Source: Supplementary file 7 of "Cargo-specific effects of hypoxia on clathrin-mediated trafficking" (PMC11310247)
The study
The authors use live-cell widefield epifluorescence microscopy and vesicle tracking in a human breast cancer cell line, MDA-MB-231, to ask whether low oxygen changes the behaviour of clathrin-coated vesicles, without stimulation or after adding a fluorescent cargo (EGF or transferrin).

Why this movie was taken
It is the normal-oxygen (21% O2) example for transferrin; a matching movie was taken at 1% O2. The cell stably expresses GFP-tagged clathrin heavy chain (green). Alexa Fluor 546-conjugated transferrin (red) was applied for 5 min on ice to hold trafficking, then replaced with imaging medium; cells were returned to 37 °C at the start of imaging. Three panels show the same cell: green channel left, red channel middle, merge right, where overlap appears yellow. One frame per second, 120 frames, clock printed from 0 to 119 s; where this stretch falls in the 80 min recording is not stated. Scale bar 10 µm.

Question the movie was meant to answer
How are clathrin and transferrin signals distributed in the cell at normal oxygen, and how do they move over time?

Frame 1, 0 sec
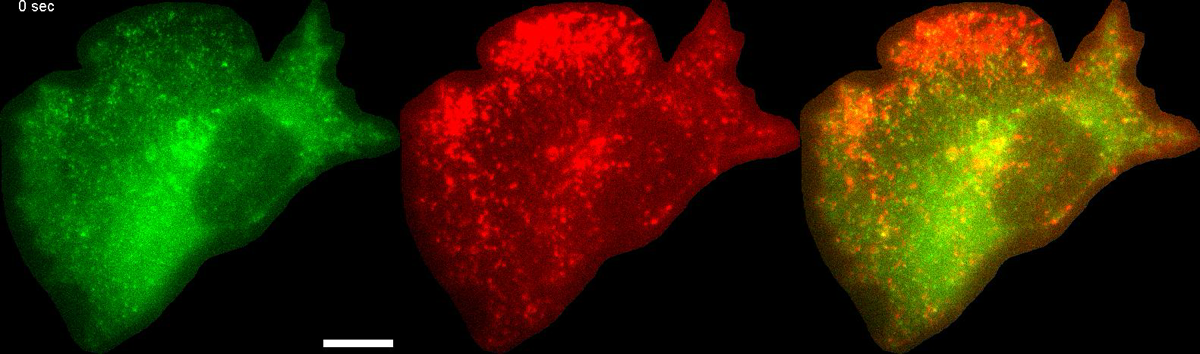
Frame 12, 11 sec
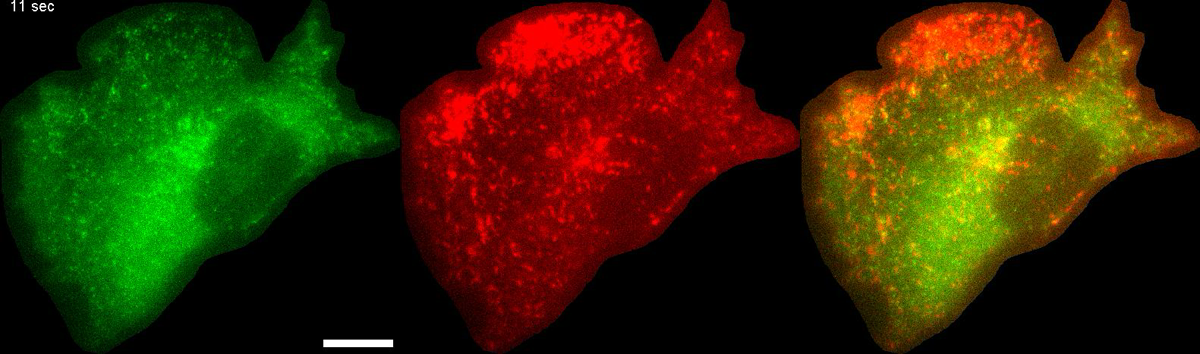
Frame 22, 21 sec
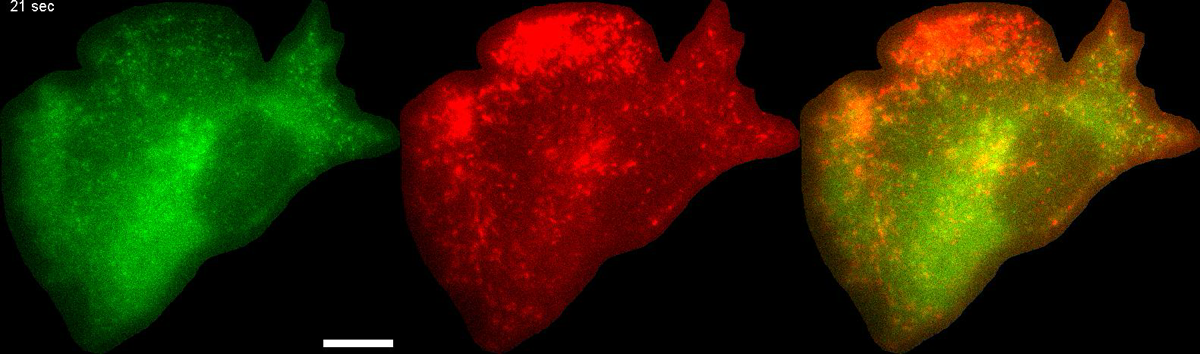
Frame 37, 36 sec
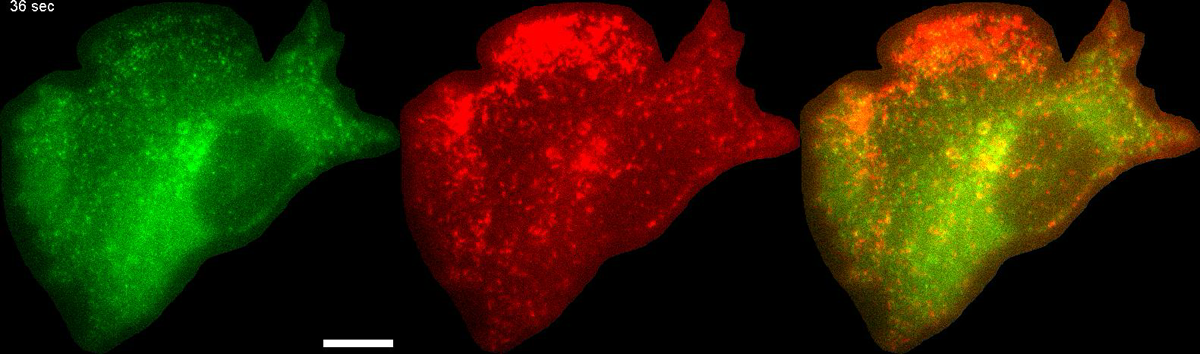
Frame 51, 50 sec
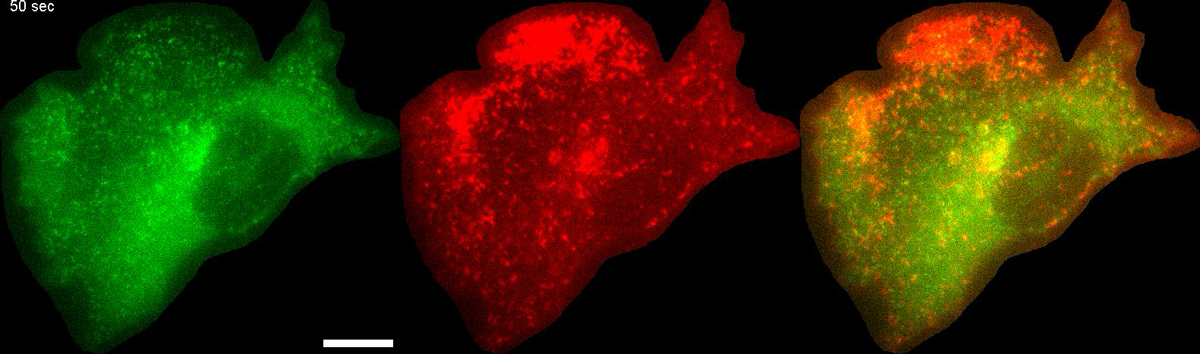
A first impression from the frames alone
A clathrin ring nearly 2 µm across persists for over 100 s, closes and reopens, and always holds transferrin. Seen: a ring-shaped GFP-clathrin body is present from the start, stands out clearly at about 37-65 s, looks solid around frames 72-79, opens again at about frames 86-92 and can be followed to about frame 106. Transferrin lies at the same place. Established: one endocytic vesicle is about 0.1 µm across and loses its coat within seconds, while flat clathrin with Hrs occurs on sorting endosomes. Inference: the clathrin probably sits on the limiting membrane of an enlarged, cargo-bearing endosome that turns or changes shape. Clathrin visible around an entire endosome, rather than in small patches, deserves attention, and such objects would distort a tracking analysis that treats every GFP spot as a vesicle. Expression of tagged clathrin heavy chain could itself enlarge endosomes.

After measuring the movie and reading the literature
A clathrin ring on a large transferrin-bearing body
In one cell, a clathrin body about 1.2 µm across at its crest lasts through a two-minute movie, looks like a ring for part of that time and carries transferrin, which fits clathrin on a large sorting endosome, though no marker was imaged to identify it.

Clathrin is best known for coating vesicles a tenth of a micrometre wide, but it also lies on sorting endosomes. The first reader picked out a clathrin ring beside the nucleus and suggested such an endosome.

What went against it comes first. No marker was imaged, so the organelle's identity cannot be tested here. Compared with other clathrin blobs of similar contrast in the same cell, the ring exceeds the 95% level in 12 of 30 four-frame windows and beats every other blob in only 3 of 30, at frames 85-96. Transferrin is present but not measurably ring-shaped: 0 of 30 windows pass the red 95% level. Its late rise, 1.33-fold, is matched by 18 of 86 other red bodies, so it is no evidence of fusion.

What stands: one body can be followed through all 120 frames and is hollow by eye at about 28-42, 52-69 and 82-105. It exceeds the 99% level of random placements in 16 of 30 windows, and simulated solid discs never give such a hole. Its crest is 1.0-1.3 µm across; the stated 2 µm is the blurred outer edge. Transferrin stands above the surroundings in 10 of 10 time bins, and bleed-through does not explain this. The hole shrinks at about 70-81 and returns, but the score also failed on one visible ring at 57-60, so closing is only partly shown.

A second, fainter body in the same cell has an intermittent clathrin ring, above the blob level in 10 of 30 windows. None of 3 other movies has an equally clear ring; two coarse candidates in the 21% oxygen EGF movie are undecided. With one cell per condition nothing can be said about oxygen.

I favour clathrin on, or clustered around, a large sorting endosome (about 0.75). Whether it is a continuous coat or several patches is open: a simulated even ring is deeper and smoother than the target, and twenty scattered patches are shallower and rougher, but the simulation is flat and ignores out-of-focus light. The tagged heavy chain may have enlarged the organelle; that is untested.

All five figures were viewed, and the passages read do not mention the ring. The nearest opened paper reports clathrin and HRS arriving together on single endosomes in waves of about 200 s; flat clathrin on early endosomes was already known. What remains is a visible example. It is a reminder that not every green object is a vesicle, but any effect on the paper's tracks was not tested.

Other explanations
(1) Several clathrin patches or budding carriers on one endosome, rather than a continuous outline: a version of the best explanation, and the likelier geometry on the simulation. (2) Separate clathrin spots or carriers near each other with no single organelle: about 0.13. For: uneven rim, one widefield plane, and only 3 of 30 windows beyond every matched blob. Against: one coherent body over 120 frames with transferrin in it. (3) TGN element seen end-on: about 0.08. For: it lies at the tip of the juxtanuclear clathrin mass and no marker was imaged. Against: transferrin throughout, rounded shape. (4) Noise, defocus or compression: about 0.02. Against: solid-disc and random nulls. (5) Bleed-through explaining the colour match: about 0.02. Against: 32% of bright green spots have red contrast at or below 0.1 of green and 55% of red spots lack green by the same criterion. Overexpressed GFP heavy chain as the cause of the size is not excluded and not tested.

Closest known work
Nearest: PMC6062606 (Wenzel 2018, opened, passages read): clathrin light chain and HRS recruited together to individual endosomes in live human cells, in waves of about 200 s after EGF, as a sorting microdomain. Same: clathrin resident on a single endosome for minutes. Differs: EGF cargo, smaller endosomes (251 nm at 5 min), microdomains. PMC10868400 (opened, passages read): flat clathrin lattices on early endosomes cited as known (Raposo 2001; Raiborg 2001, 2006); Drosophila, Notch. PMC2691479 (opened, passages read): clathrin heavy chain overlaps SNX4 and EEA1. PMC6028553 and PMC4181756: abstracts only. Left as new: only that a clathrin outline of a micrometre-sized transferrin-bearing body can be seen in a widefield reporter movie; not found in ten title-and-abstract searches, which do not cover figures or closed papers.

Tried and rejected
Claim of a transferrin ring: dropped as a measured result (0 of 30 windows). Claim that the body gains transferrin by fusion: dropped (18 of 86 other red bodies rise as much). Single-frame hole score: too noisy (33 of 120 frames above its 99% null). First cross-talk test: discarded because of a zero time-sigma in the filter, repeated per frame. First crop missed the ring. Rim-by-rim green-red correlation: too variable (0.04-0.81). Detector hit at (115,69) in the main movie and those in the 1% movies rejected by eye.

